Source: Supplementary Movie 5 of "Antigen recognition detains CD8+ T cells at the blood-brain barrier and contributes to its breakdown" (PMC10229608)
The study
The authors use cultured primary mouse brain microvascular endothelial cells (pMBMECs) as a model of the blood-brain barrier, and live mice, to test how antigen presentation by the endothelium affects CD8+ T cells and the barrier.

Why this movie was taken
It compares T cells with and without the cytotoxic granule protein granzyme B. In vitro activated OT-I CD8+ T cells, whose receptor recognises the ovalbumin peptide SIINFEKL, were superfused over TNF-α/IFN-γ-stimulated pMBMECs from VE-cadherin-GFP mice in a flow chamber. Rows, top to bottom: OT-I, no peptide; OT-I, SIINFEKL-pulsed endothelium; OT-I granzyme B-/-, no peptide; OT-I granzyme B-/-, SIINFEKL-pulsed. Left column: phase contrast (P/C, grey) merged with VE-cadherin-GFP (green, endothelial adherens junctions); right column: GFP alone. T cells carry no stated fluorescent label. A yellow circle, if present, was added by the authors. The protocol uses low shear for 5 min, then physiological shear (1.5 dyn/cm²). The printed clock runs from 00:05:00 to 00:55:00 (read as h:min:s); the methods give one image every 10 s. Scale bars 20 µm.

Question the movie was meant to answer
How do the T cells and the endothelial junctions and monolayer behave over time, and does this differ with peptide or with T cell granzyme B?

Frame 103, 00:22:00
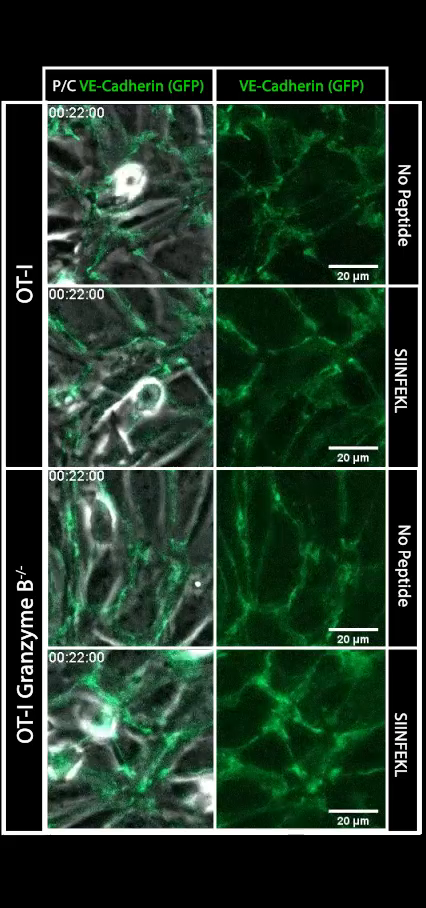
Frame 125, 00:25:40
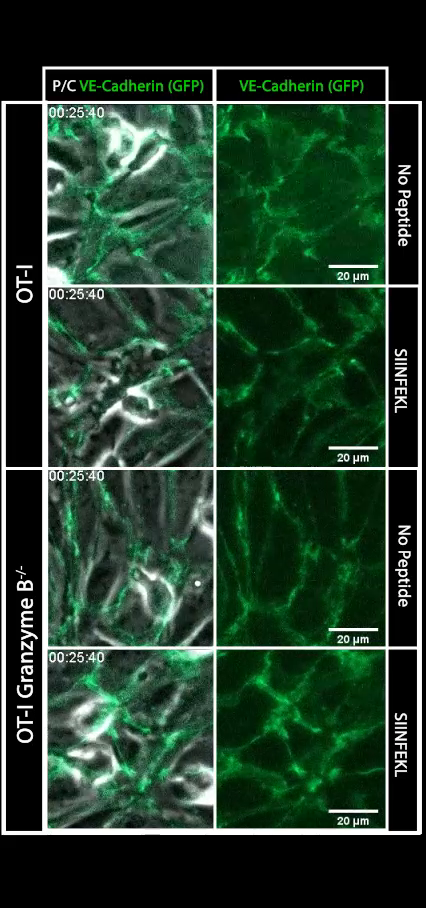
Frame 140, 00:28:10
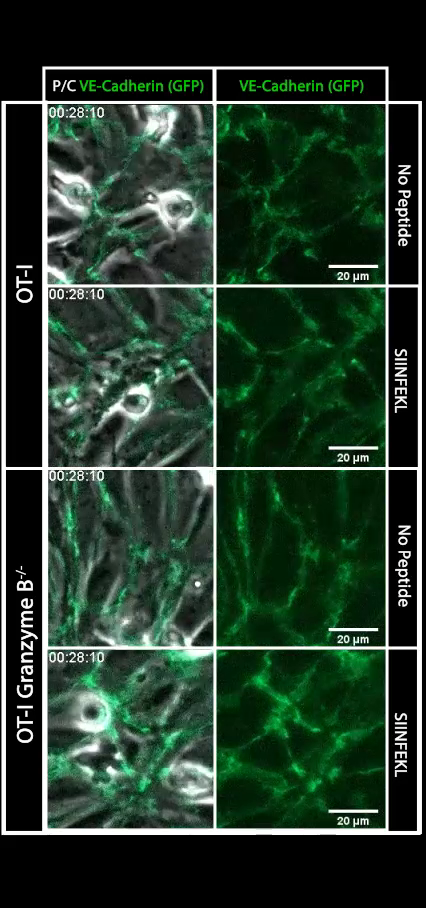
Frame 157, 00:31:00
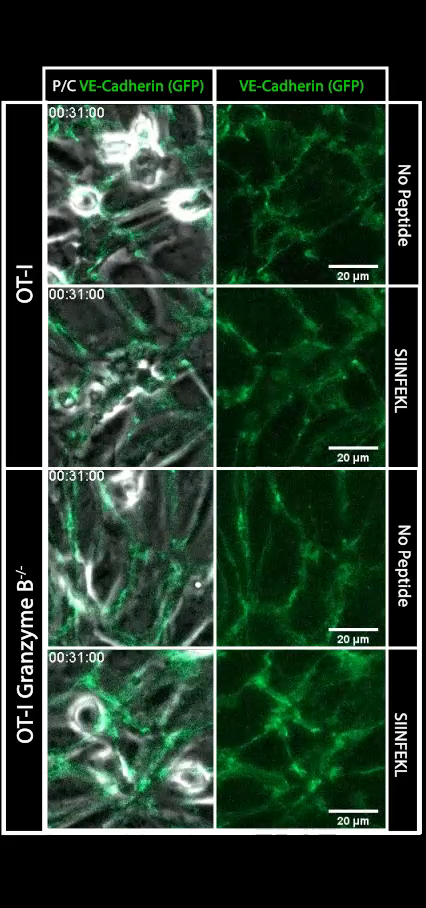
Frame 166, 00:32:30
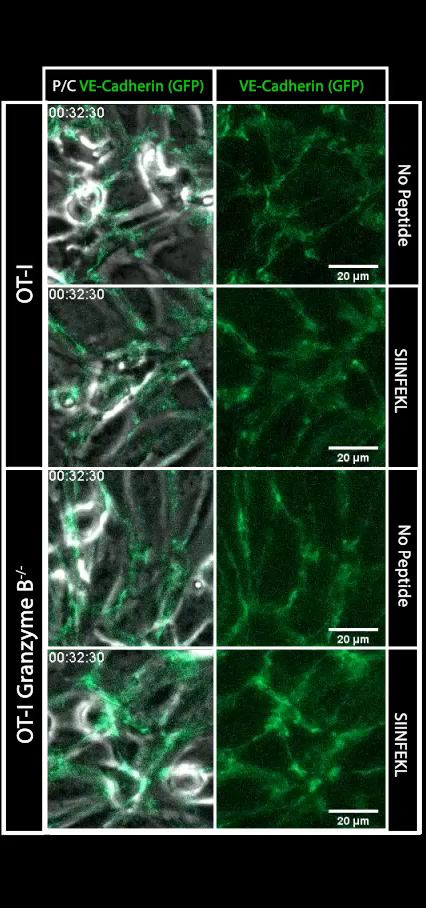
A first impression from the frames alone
Small fixed ring framed by VE-cadherin persists for over 30 minutes. Seen: after the left-hand T cells lose their rims, a small round phase object, roughly 6–8 µm across, stays at a VE-cadherin node until the end. In the merged view the GFP often forms a box or ring around it. The notes do not explain it. Inference: it could be a T cell stalled in paracellular crossing inside a junctional pore, an engulfed apoptotic fragment, or an endothelial vacuole. A T cell held in the junction would matter for the barrier even where strands look continuous. The node existed before the ring, so chance overlap is possible.

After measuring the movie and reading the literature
Small ring at junction is probably cell debris
One small round body about 7 µm across settles at an endothelial junction where killer T cells had been and stays for at least 36 minutes, but the junction protein shows no hole or ring around it, and its most likely identity, untested here, is a fragment or vesicle like those that dying endothelial cells shed in another movie of the same paper.

When killer T cells meet their antigen on brain endothelium they stop, and the endothelium beneath them breaks up. The first reader noticed a small ring left at a VE-cadherin node in this condition and asked whether a T cell might be lodged in the junction. What follows rests on one object in one field, with no T-cell label, death dye or depth information; its identity is therefore inferred.

The object is real. From frame 79-80 (about 18 min) to the end at 55 min there is a round phase body, a dark ring with a bright core, about 7 µm across. It tracks well after frame 80, and a template of it finds nothing comparable in the other three rows. It is not strictly fixed: it moves about 8 px in each axis, with the nearby monolayer and the VE-cadherin node.

The VE-cadherin frame does not hold up. In the GFP-only panel, aligned to the merge, signal inside the phase ring is higher than on its rim in 8 of 8 time windows (ratio 1.07-1.33), whereas a synthetic 5 µm hole gives 0.43-0.50. A bright node lies on one side and a fainter patch on the other, both there before the object. The box in the merge is the phase halo between them. Two measurements lean the other way: a shallow trough between the patches, and rim coverage that late in the movie reaches the 95th percentile of random spots. A narrow slit is therefore not excluded; an open pore is.

Where did it come from? At frames 61-72 a small round body lies at the lower edge of the left T-cell contact and shifts left; by eye it leads to the object, but automatic tracking fails at frames 76-78. GFP at the site dips while the T cell is there and recovers as the object appears, which could be a brief crossing or displacement. In the same group's assay, transient loss of junctional GFP marks paracellular crossing (PMC8121105).

In Movie 4, two of six inspected sites show dying endothelium shedding small bodies with a dark ring and bright core. They were short-lived, and the present object exceeds the usual 1-5 µm apoptotic body, so the match is imperfect. A cell fragment or debris-filled vacuole is most likely (about 0.6); a T cell holding a pore open is unlikely (about 0.06). The paper's passages and Figs 4 and 5 do not mention it but report the endothelial death that could produce it. Low interest.

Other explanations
1) T cell stalled in an open paracellular pore: about 0.06. For: junctional site; GFP at the site dipped while the T cell was there (box mean 79 at frames 45-48, 56 at 61-64, 76 at 85-88), as brief crossing or displacement would give. Against: GFP had recovered when the object was established, and no hole is seen in 8 of 8 windows while a synthetic 5 µm hole is detected.
2) Empty endothelial vacuole of the healthy neighbour: about 0.15. For: smooth outline, slight enlargement. Against: bright core, possible precursor in the T-cell contact.
3) T cell or uropod remnant under or over the monolayer with the junction closed: about 0.14. For: the T-cell body disappears here at frames 73-79. Against: no label, fate not followed, smaller than the rounded T cells in the row by eye.
4) Pre-existing debris uncovered when T cells left: about 0.05. It is not seen before frame 60, but T cells cover the site for much of that time.
Chance adjacency to the node fits any of these.

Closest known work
Nearest opened: PMC8121105, same group and pMBMEC VE-cadherin-GFP flow assay. Same: paracellular diapedesis scored by transient loss of junctional GFP; pores close to 5 µm. Differs: CD4 T cells; no persistent 7 µm body described in the passages read.
PMC5216387 (opened): T cells and HUVEC make apoptotic bodies, typically 1-5 µm. Same kind; other system and smaller.
PMC5712531 (opened): review, endothelial cells are non-professional phagocytes; makes engulfment plausible only.
PMC4490561 (not opened, abstract): beads-on-a-string apoptotic bodies in monocytes, like the Movie 4 strand.
PMC10431918 (not opened, abstract): uropod detachment of neutrophils; bears on rival 3.
Left as new: only one long-lived (37 min) body at a junction, not enough for a claim.

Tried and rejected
Ring or hole in GFP: negative by radial and quadrant profiles and by phase-ring-centred inside/rim ratio with a synthetic-hole control and random-spot null. The null is wide (5th-95th percentile 0.62-1.52), so the ratio rules out a 5 µm hole, not a narrow slit. Before the object the same place gave 0.79-0.93.
Kymograph: shallow trough, not a pore. Backtracking by template: lost at frames 76-78. GFP content of the precursor as proof of endothelial origin: rejected, overlies a junction strand.
Template search of Movie 4: scores 0.60-0.68, mostly false hits; the two useful sites came from viewing crops. Their size in µm was not obtained because no scale bar was located; one was about 27 px across in the decoded movie.

